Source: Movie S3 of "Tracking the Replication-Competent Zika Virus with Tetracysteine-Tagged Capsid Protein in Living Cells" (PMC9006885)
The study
The authors insert a small tetracysteine (TC) tag into the capsid protein of Zika virus (between amino acids 27 and 28; Natal-RGN strain, "NR-TC27"). The tag becomes fluorescent when it binds a biarsenical dye (FlAsH, green, or ReAsH, red), so they can film capsid protein or single virus particles in living cells.

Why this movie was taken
It is part of the single-particle work on the early stage of infection. The cells are hCMEC/D3, a human brain microvascular endothelial line used as a blood-brain barrier model, stably expressing Lifeact-EGFP (green, labels actin) so that filopodia, the thin finger-like protrusions, can be seen. Red is ReAsH on the capsid of purified virus particles. Cells were incubated with labelled virus for 10 min at 4°C, then moved to a 37°C chamber for confocal imaging. Single panel, 10 frames; the printed clock runs from 0:00 to 7:11 (probably min:s; unit not stated). Scale bar 2 µm.

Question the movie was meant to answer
Where is a single virus particle relative to the cell and its protrusions, and does its position change over time?

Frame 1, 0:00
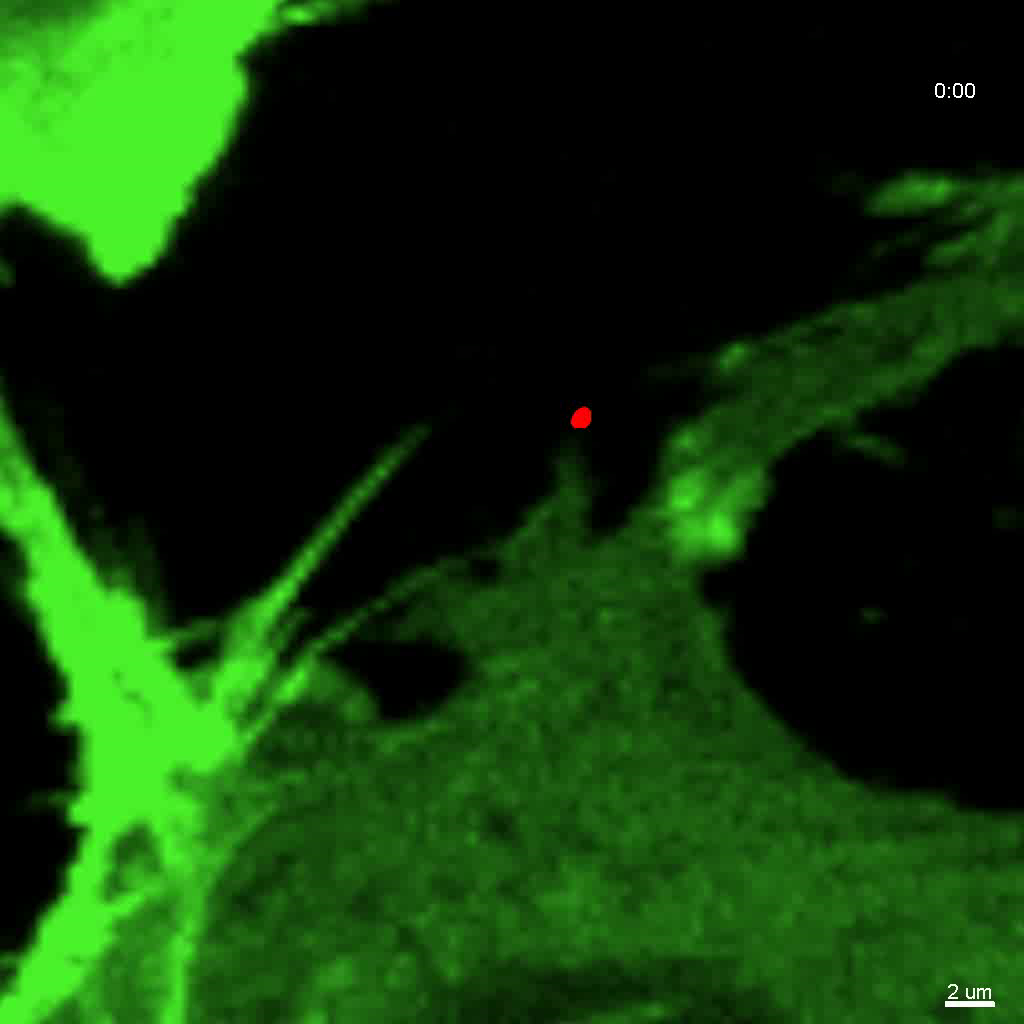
These brain endothelial cells normally seal the blood-brain barrier, and here they are meeting Zika virus at their surface. Lifeact-EGFP reports filamentous actin, including the parallel bundles that stiffen filopodia. In such protrusions, actin assembles at the tip while myosin and retrograde flow pull the bundle rearward. Other viruses are known to bind filopodia and "surf" this flow to the cell body, where endocytosis is more active. Zika enters mainly by clathrin-mediated endocytosis followed by fusion in acidic endosomes. Binding in the cold lets particles attach while largely blocking uptake, so warming to 37°C releases membrane traffic and actin dynamics more or less together.

At the start, one ReAsH-capsid particle lies outside the cell body, just beyond the visible tip of a short, tapering protrusion, roughly 5 µm from the broader cell margin. It is probably tethered there, perhaps by a distal stretch too thin or actin-poor to detect, but a single frame cannot distinguish this from attachment to the substrate. The spot is far wider than a 50 nm virion, so its size cannot show whether it is one particle or a small cluster. A much brighter neighbouring cell, probably expressing more Lifeact, extends a straight filopodium about 12 µm long into the gap, with no labelled particle on it.

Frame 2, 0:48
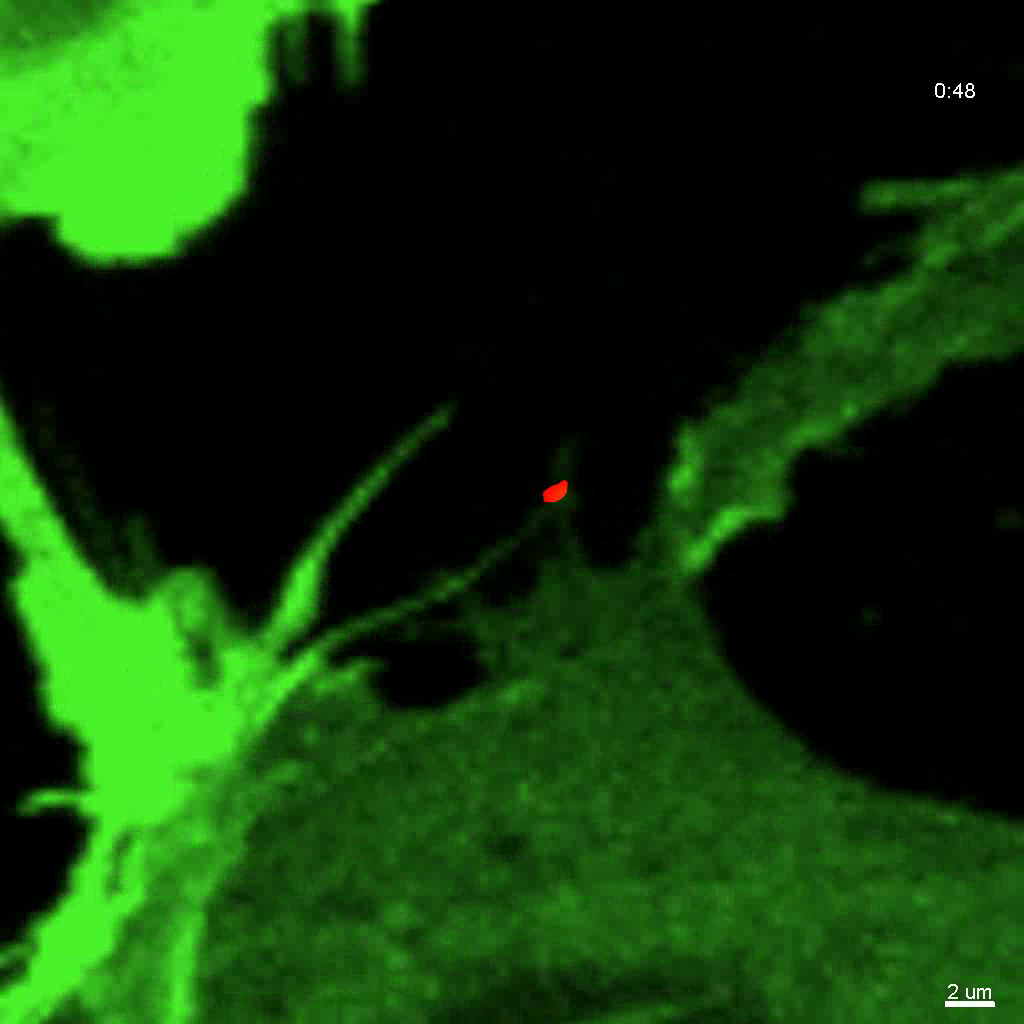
The cell is probably drawing the particle inward along its protrusion. In 48 s (if the clock is min:s), the ReAsH-capsid spot moved about 3 µm toward the cell body and now sits on the shaft, with faint Lifeact signal still extending beyond it. The tip stayed in about the same place, so wholesale retraction is unlikely to account for the move, and fixed attachment to the substrate is now ruled out. The mean speed, roughly 65 nm/s or 4 µm/min, lies within the 1-5 µm/min reported for actin retrograde flow but is faster than the roughly 2 µm/min averaged by viruses surfing on protrusions of other cells [PMC2518865]. Flow may therefore not be the whole cause, and two time points cannot exclude diffusion along the membrane or detachment and rebinding.

The lamella beside the protrusion has pulled back by 1-3 µm, leaving exposed a thin actin-rich strand that runs from the bright neighbour to the particle's position. The particle may therefore be at a contact between two cells' processes, and which membrane holds it is unresolved. The neighbour's long filopodium has bowed and its tip has moved about 1 µm, so these protrusions are actively remodelling. Nothing yet shows uptake.

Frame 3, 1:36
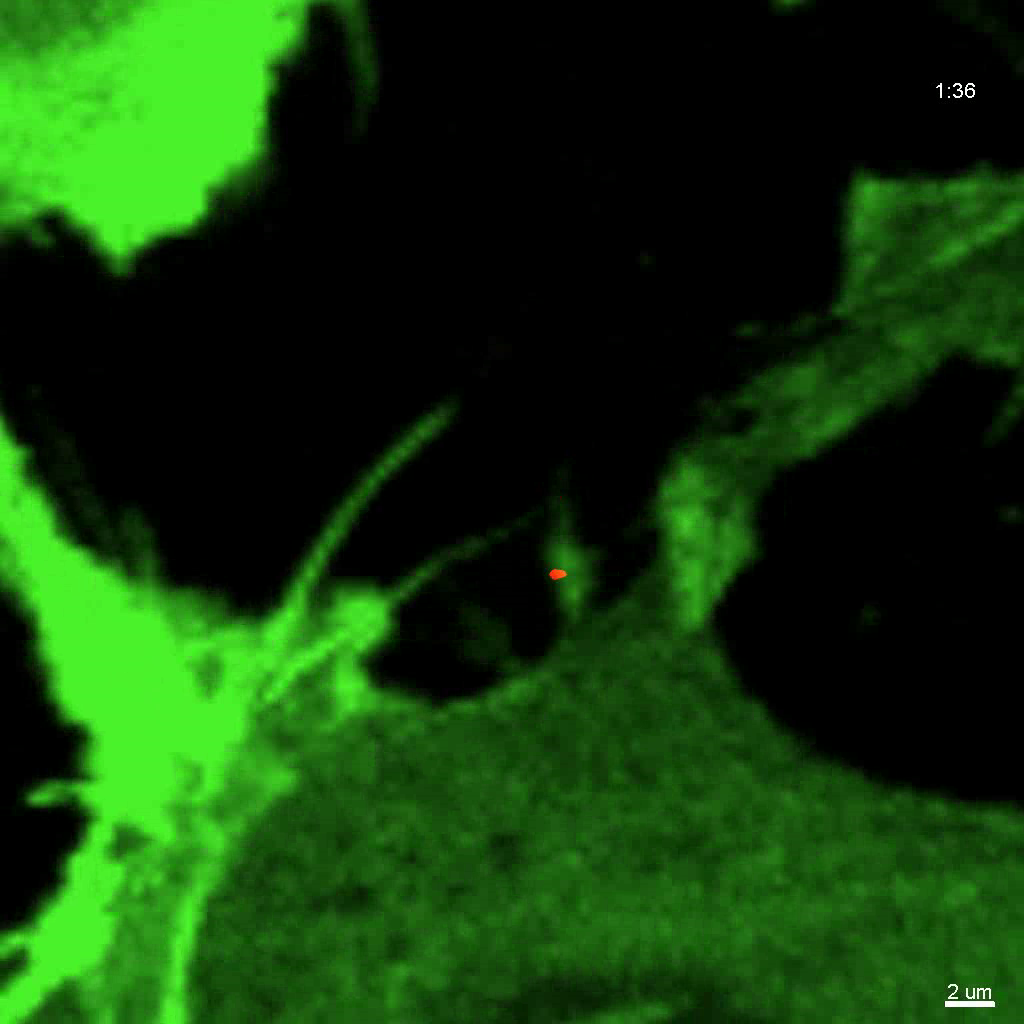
The particle is now travelling with the dimmer cell's protrusion, which settles the question of whose process holds it. The ReAsH-capsid spot moved another 3.3 µm or so toward that cell, leaving behind the neighbour's thin strand, which still ends near the spot's earlier position. Two successive steps toward the cell body at about 65-70 nm/s make directed transport more likely than random diffusion, probably by coupling of a bound receptor to rearward-moving actin.

The cell margin is also withdrawing, however, and unevenly: it receded by about 1.6 µm on the side of the protrusion facing the arm, and by more than 3 µm on the side facing the neighbour. The particle has therefore gained only about 1-1.7 µm on the nearest margin, and half or more of its travel may be retraction of the membrane carrying it. The faint distal tip has shortened only about 1 µm, too little to explain the whole move. Stronger Lifeact signal around the particle suggests actin gathering in the protrusion's lower part, as does a new actin-rich bulge at the base of the neighbour's strand. The spot is smaller, but a focus shift could explain that, so uptake is not shown.

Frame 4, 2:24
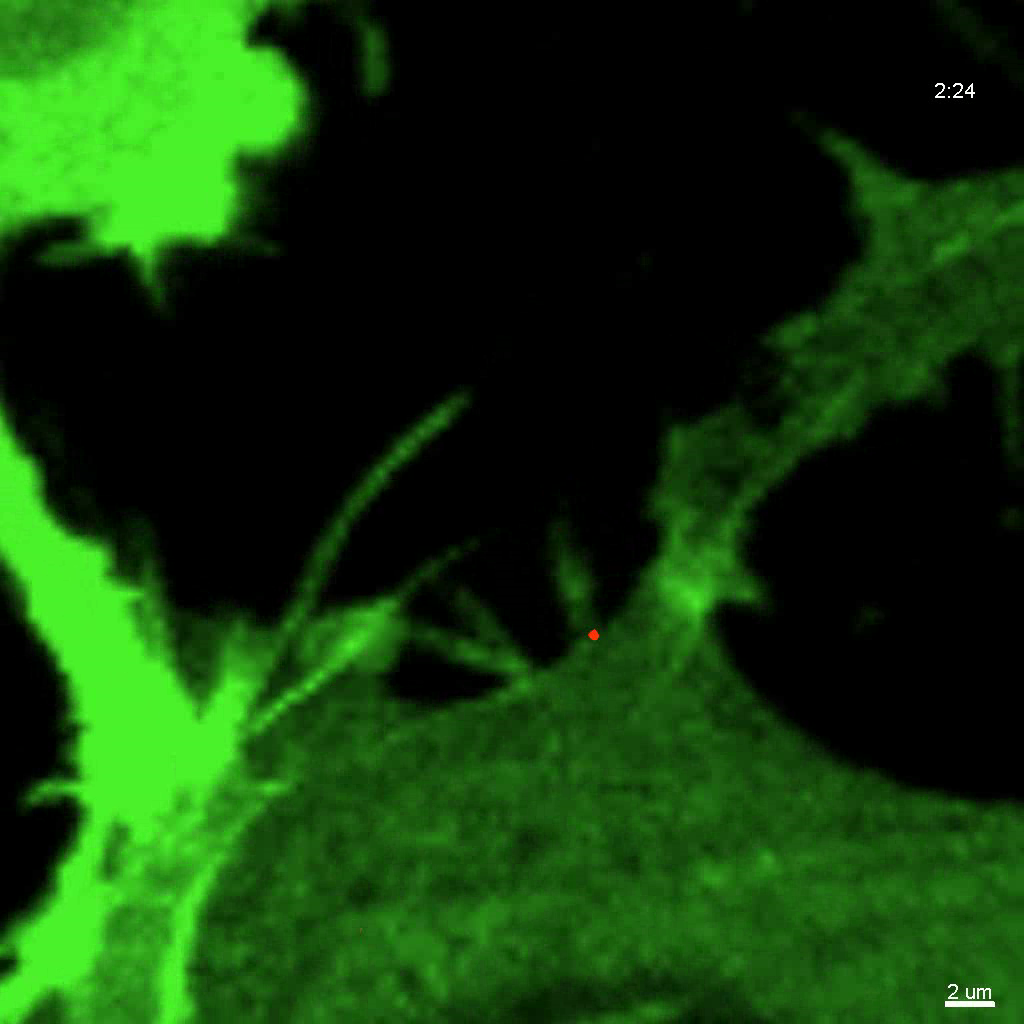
The particle has completed its trip down the protrusion and reached the dimmer cell's margin. The ReAsH-capsid spot moved another 2.9 µm or so toward the cell and now sits where the protrusion's base meets the cell body. Three successive inward steps, each at about 60-70 nm/s, strengthen the case for directed transport, probably a bound receptor coupled to rearward-moving actin. The margin here receded by less than 1 µm, so, unlike in the previous interval, the particle closed most of its distance to it. The protrusion's visible tip shortened by about 2 µm, however, so retraction may have contributed.

The neighbour's thin strand withdrew by about 3 µm while the particle kept moving inward, further evidence that the strand was not carrying it. New actin-containing processes now span the gap between the two cells, probably re-establishing contact. The particle has reached a region where endocytosis could occur, but surface-bound and internalised virus would look alike here.

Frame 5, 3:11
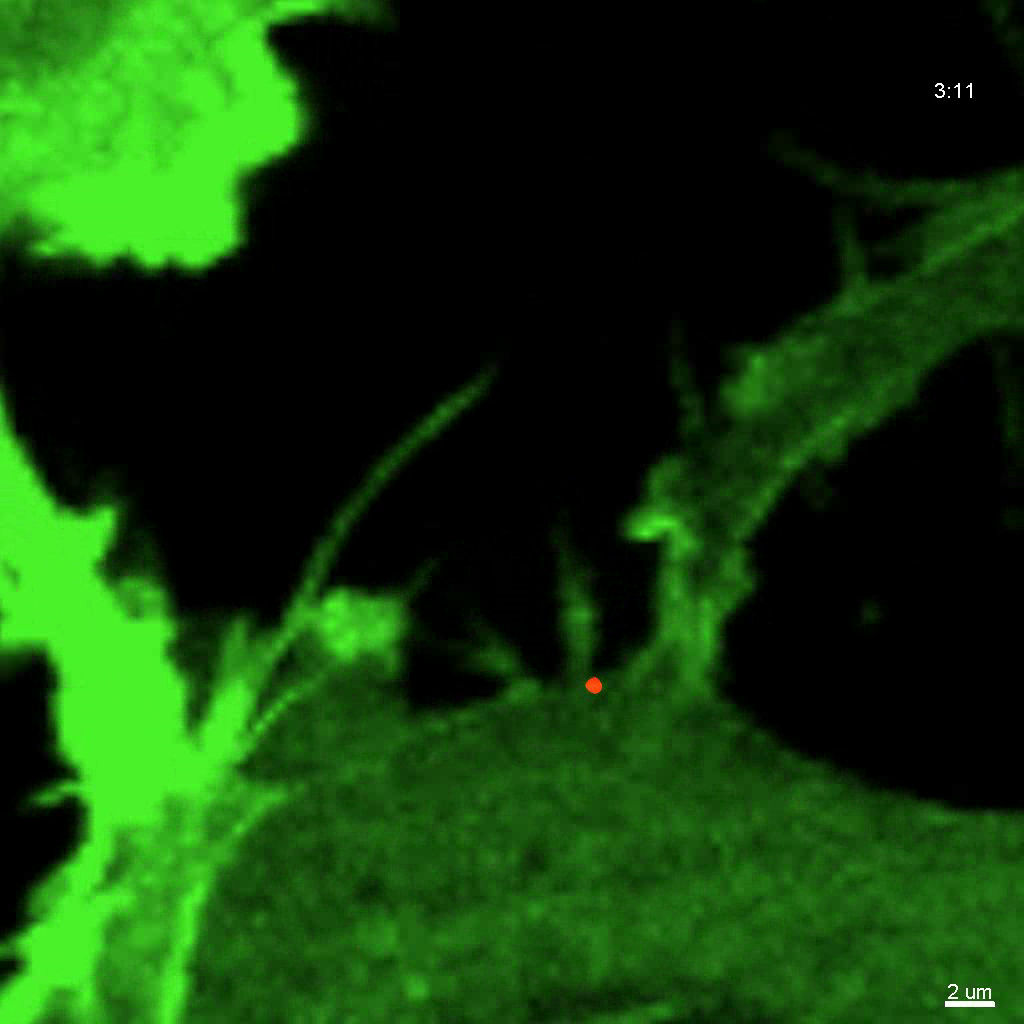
The particle is still moving inward, but the dimmer cell's retreating margin now seems to account for much of the movement. The ReAsH-capsid spot moved about 2 µm farther in, slower at roughly 40 nm/s, while the local margin receded by about 1-1.5 µm, so the particle now lies just inside the cell outline. The protrusion's tip barely moved as its base receded, so collapse of the protrusion is not carrying the particle. Surface virus coupled to rearward cortical flow, or held by withdrawing membrane, would explain this; early uptake would look similar. The spot's area roughly doubled, which could reflect focus and says nothing reliable about the particle's state.

The processes that spanned the gap have dimmed, with only short stubs at the dimmer cell's margin still bright and very faint extensions toward the neighbour, so contact has weakened but its loss is not certain. The neighbour's actin-rich bulge has rounded up and its thin strand has shortened, yet its long filopodium has extended by about 1.5 µm. The dimmer cell's arm has narrowed, leaving thin processes that are probably retraction fibres or filopodia.

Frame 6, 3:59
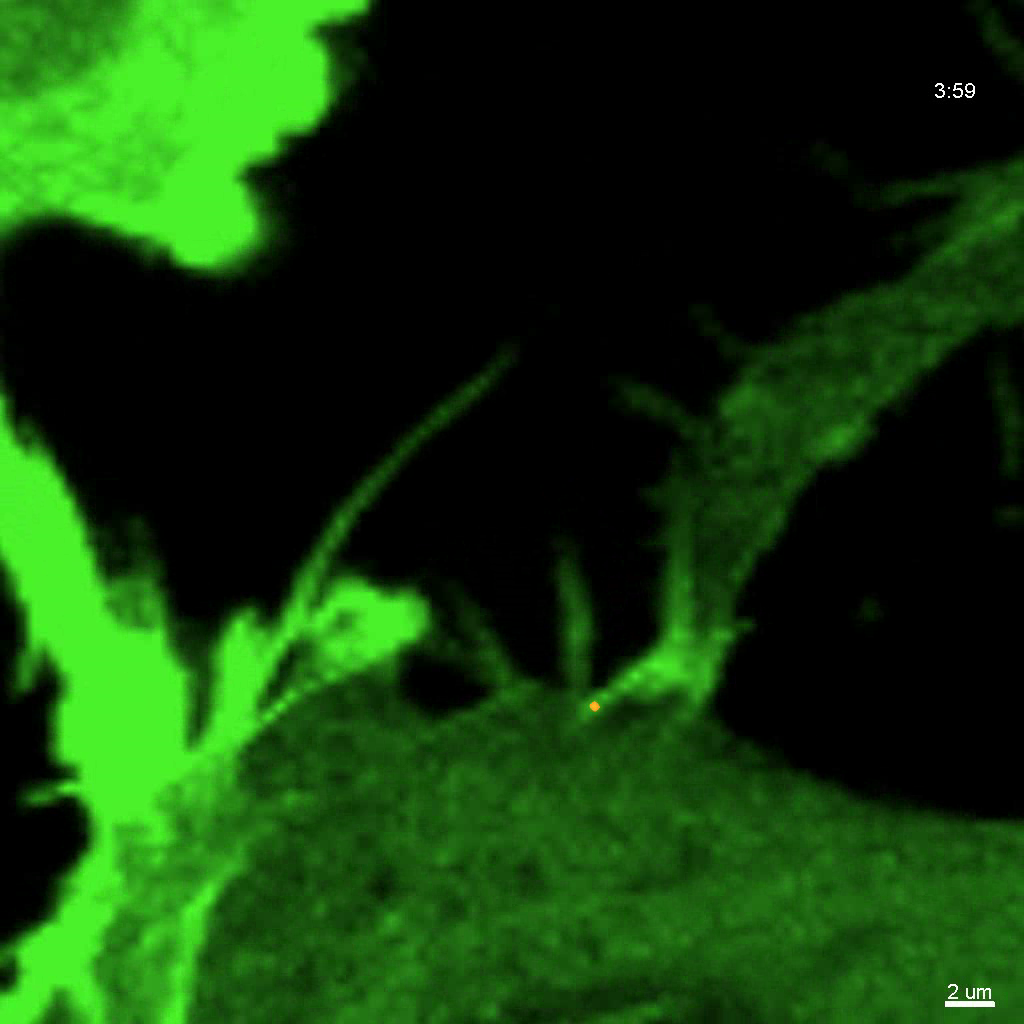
The particle's inward run is slowing as it enters the edge of the dimmer cell, as expected if it has left the protrusion's rearward-moving actin for the slower or less aligned cortex. The ReAsH-capsid spot advanced only about 0.9 µm, roughly 20 nm/s against 60-70 nm/s on the protrusion. The protrusion stays upright and only slightly shorter, so it has delivered the particle without collapsing.

A new Lifeact-rich strand runs from the base of the cell's arm to the particle. It is probably a margin bundle or membrane fold formed as the arm reorganises; the overlap alone does not show that the virus recruited this actin. The smaller spot could reflect focus or bleaching, and surface-bound virus is still indistinguishable from virus in an early endocytic vesicle.

The neighbour's actin-rich bulge has brightened and become ring-like, resembling a ruffle or cup, while its long filopodium has grown about another 1 µm. Thin processes from the dimmer cell's margin again reach up to and alongside this bulge, narrowing the hole between the cells, so contact between them is being renewed. No labelled particle is on any of these structures.

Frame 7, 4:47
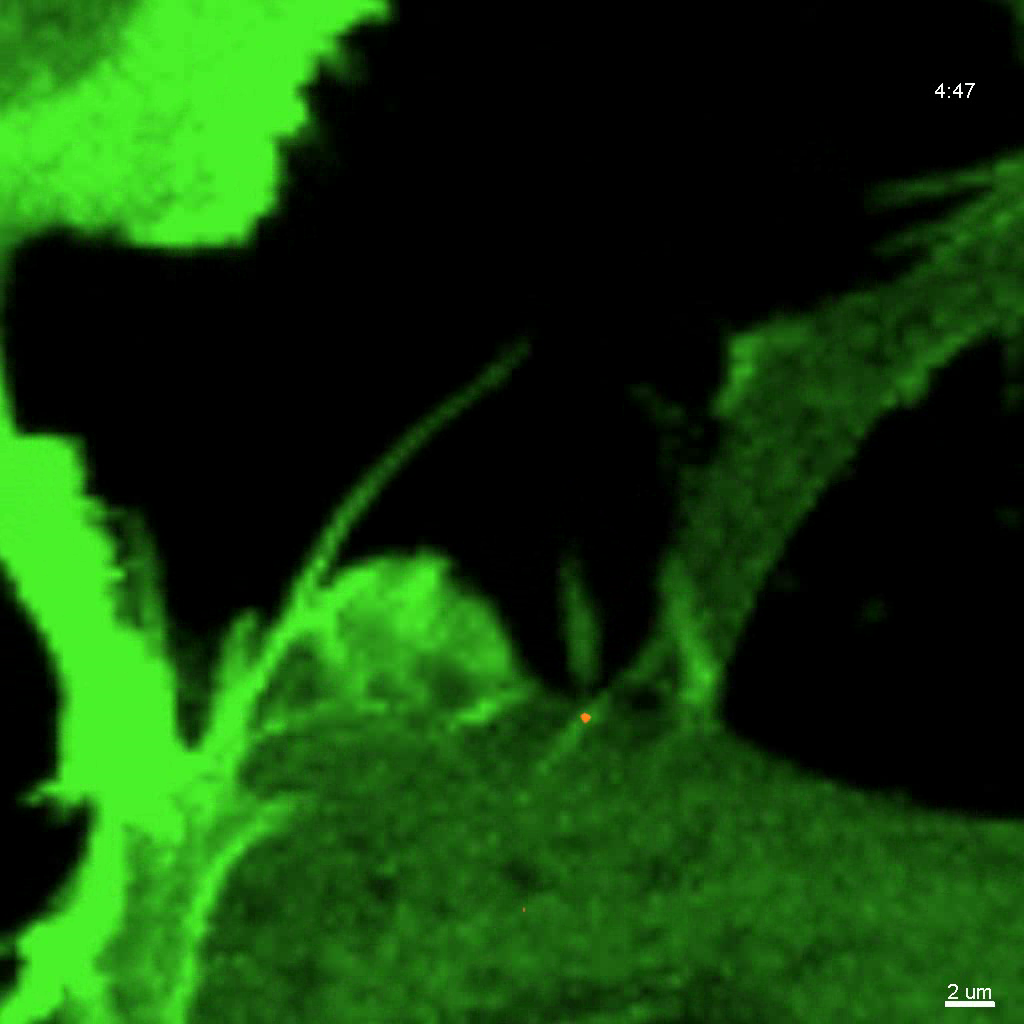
The particle has nearly stopped at the dimmer cell's edge: the ReAsH-capsid spot moved only about 0.6 µm (roughly 12 nm/s), so the fast transport on the protrusion is over. The Lifeact strand from the arm's base has dimmed but now runs through the particle and about 2.5-3 µm farther into the cell outline. This makes a simple margin bundle, as I suggested, less likely than a cortical bundle or membrane fold. The particle's small step lies along this strand, so the two may be coupled, though one short step cannot show it. The slowdown would suit virus on the cortex or held in a forming endocytic site; uptake remains undemonstrated.

The neighbour's ring-like bulge has opened into a broad lamella, supporting a ruffle over a cup. Its front advanced about 4 µm, closing the gap and meeting or overlapping the dimmer cell's margin, probably through branched actin assembly. It stops about 3 µm short of the particle, so nothing suggests the virus triggered it.

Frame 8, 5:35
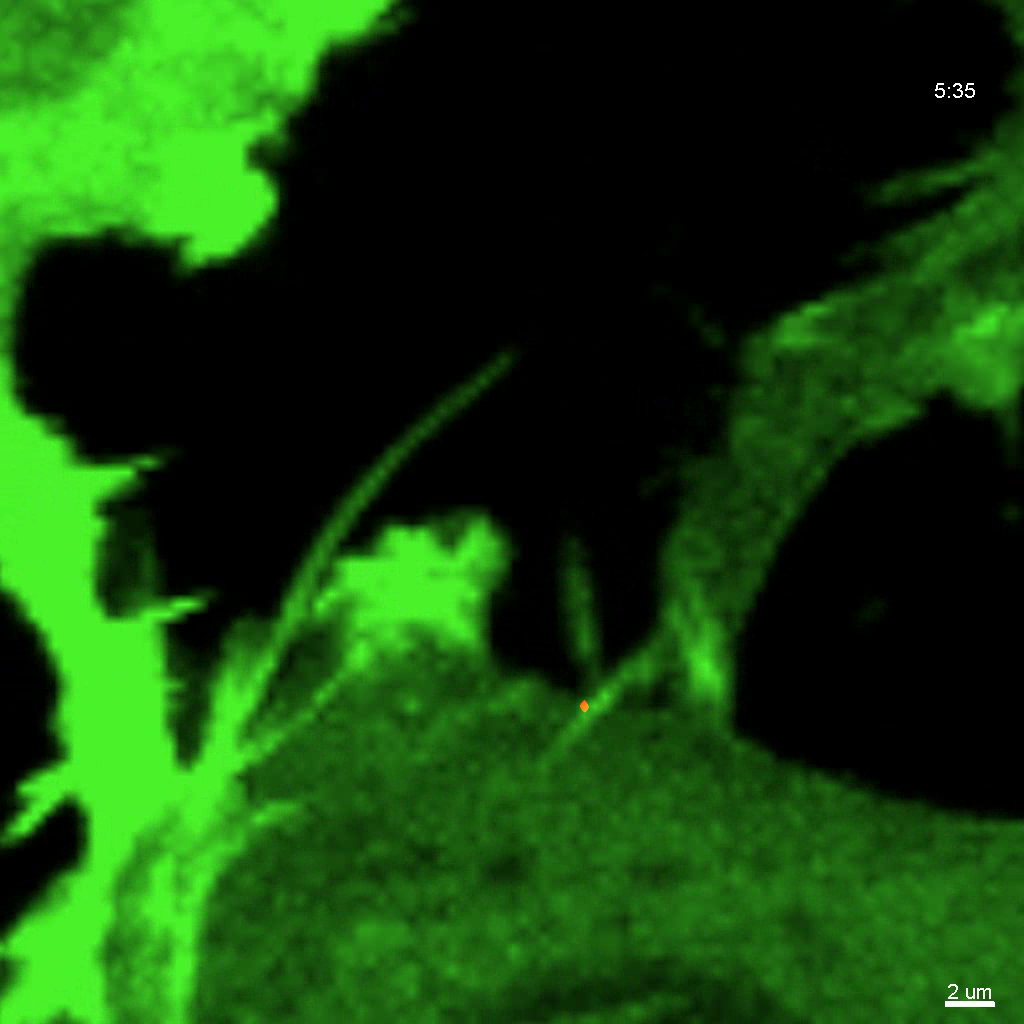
The particle's inward run has stopped, and it appears to be held at the dimmer cell's edge rather than carried deeper. The ReAsH-capsid spot shifted only about 0.5 µm, this time back toward the protrusion, a step small enough to be local jiggling or movement of the cortex beneath it. It now sits beside the Lifeact strand rather than moving inward along it, which weakens the coupling I suggested, even though the strand has brightened. The protrusion has regrown slightly, by roughly 0.5 µm, so its actin is still active although the virus has left it. A pause at the edge would suit a bound receptor confined by cortex or a forming endocytic site, but neither is shown.

The neighbour's lamella has condensed into a compact, ragged, strongly Lifeact-positive mass, probably a ruffle folding up. Its side facing the particle withdrew by about 1 µm, while dimmer-cell signal now fills the area along its base, either by advancing or by being uncovered. The long filopodium has shortened slightly.

